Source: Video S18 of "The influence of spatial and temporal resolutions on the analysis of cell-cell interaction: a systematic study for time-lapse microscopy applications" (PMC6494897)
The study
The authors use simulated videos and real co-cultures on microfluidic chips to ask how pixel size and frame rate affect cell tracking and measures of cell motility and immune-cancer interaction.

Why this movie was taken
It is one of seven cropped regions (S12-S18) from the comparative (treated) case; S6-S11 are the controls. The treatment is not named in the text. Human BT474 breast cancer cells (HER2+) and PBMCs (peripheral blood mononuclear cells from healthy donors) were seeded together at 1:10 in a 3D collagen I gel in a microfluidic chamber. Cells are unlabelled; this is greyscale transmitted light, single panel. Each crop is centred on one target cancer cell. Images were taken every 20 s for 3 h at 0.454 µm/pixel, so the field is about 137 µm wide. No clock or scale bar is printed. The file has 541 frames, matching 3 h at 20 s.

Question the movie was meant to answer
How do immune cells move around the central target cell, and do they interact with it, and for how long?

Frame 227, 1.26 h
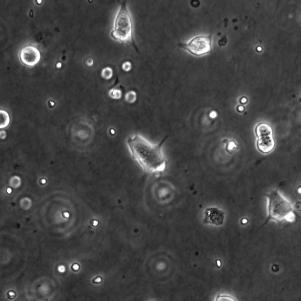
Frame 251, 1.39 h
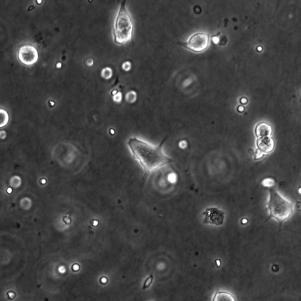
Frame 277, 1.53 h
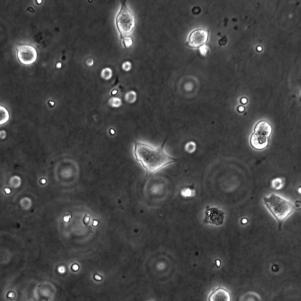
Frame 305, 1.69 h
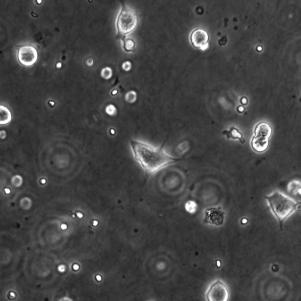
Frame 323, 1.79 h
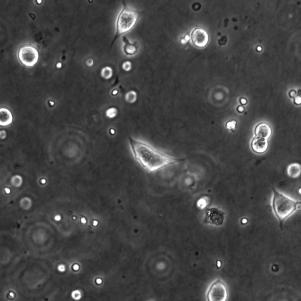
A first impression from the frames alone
An out-of-plane cell may stay beside the target far longer than any in-focus visitor. Seen: from about 1.2 h to 2.7 h nearly every panel shows a ringed, defocused cell just below the target. It shifts by several micrometres, at times overlaps the target's lower edge, and remains nearby as the target changes shape. Earlier notes treated such cells as separate passing events. Inference: if it is one cell, its association (over an hour) exceeds the roughly 40-minute in-focus encounter, so single-plane contact times would miss the longest neighbour. It could be a PBMC held near the target, a second cancer cell at another depth, or several cells in turn.

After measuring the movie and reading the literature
Blurred cell lingers beside target without proven contact
One small out-of-focus cell, in view for the whole three-hour film, drifts up beside a breast cancer cell, stays near it for about 85 minutes and drifts off, but it hardly slows there, and other blurred cells wander just as locally with no in-focus cancer cell beside them.

The deciding test, the cell's depth, cannot be run: there is one focal plane and no label. So contact, and even cell type, are untested. What can be checked is identity, duration and whether the stay is unusual.

Seen: 1 of 1. The ringed profile is one cell, followed by eye-anchored tracking from first frame to last. It starts about 18 um from the target's outline, comes in at about 1.2 h, stays at a median 6.7 um, and leaves after about 2.6 h. It is within 10 um for 85 min and within 12 um for 93 min, but within 4.5 um for only 11 min. Drift and frozen frames do not explain it.

The larger claim, an association longer than any in-focus visitor, is weaker. The cell moves at 0.82, 0.69 and 0.77 um/min before, during and after the stay, so it hardly slows. Two other motile ringed cells, one in S12 and one in control S6, wander within a 10 um radius for 84 and 81 min, with no large in-focus cell beside them (33 and 22 um away). By that measure this cell scores 99 min: longer, but of the same order. A still ringed cell in this field stays about two hours with no target nearby. And on the neighbouring cancer cell an in-focus small cell is against or beside it in 15 of 15 views spanning 93 min, though that cell was not tracked between views. So long in-focus stays occur in this field; the contrast is confined to the central target, whose in-focus visitors I viewed only in part.

Against my reading: in three chance tests the stay is longer than most random ones, with p from 0.013 to 0.14 by test and distance. The case was chosen for its length, so I treat this as suggestive for one cell, not as evidence of holding.

My explanation, inferred: a slow PBMC at another depth of a 200 um high chamber passes the target in projection.

The source paper measures interaction within a two-dimensional radius; I found no passage on defocused cells, and Figure 6 shows other regions. Nearest known work opened reads depth of leukocytes in collagen from diffraction patterns. What is new is only this instance. That single-plane times may miscount out-of-plane neighbours is a fair caution, not shown here as an error in their numbers. A z-stack with labelled PBMCs would settle it.

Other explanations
(1) PBMC truly held at, or drawn to, the target's upper or lower surface, about 13%. For: low p at some thresholds; slight slowing. Against: persistent defocus; tight stay only 11 min. Test needed, z position, cannot be run on these data.
(2) PBMC confined by matrix or by an unseen cell at its own depth, about 7%. For: 20 x 26 um range in 3 h. Not excludable without z.
(3) Several cells in turn, about 2%. Against: continuous close-spaced views; the crossing ring at 433-475 is larger and separable.
(4) A second cancer cell at another depth: unlikely; the profile looks like other PBMC-sized rings (inference; defocus size not calibrated, cells unlabelled).
(5) Drift, repeated frames or focus change: rejected.

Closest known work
Nearest opened: PMC9232129 (passages): tracks unlabelled neutrophils in 3D collagen from diffraction patterns, with depth precision about 20-30 um against 1-2 um laterally. Same: unlabelled leukocytes in collagen, rings carry depth. Differs: no cancer cells, no contact times.
PMC6494897 (source, opened): same data and 2D interaction measure; no depth.
PMC10079262 (opened, passages): imaging artefacts and limited windows bias immune-cell tracks; general.
PMC5630614 and PMC3137636: search results only, not opened.
Left as new: only this single instance, one out-of-plane cell beside one target for about 85 min.

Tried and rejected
Unanchored tracking was captured by a still ring. The first restart null began outside the threshold and was empty; redone from frame 218. The first survey crashed and was fixed; it breaks this cell's track and in S6 and S9 may count still, nearly in-focus objects (its longest entries have SD near 0), so I no longer lean on those 180-min entries and use the two motile cells checked by eye. My earlier rough ring-based depth estimate is withdrawn as uncalibrated. The in-focus comparison is sampled by eye, not tracked.

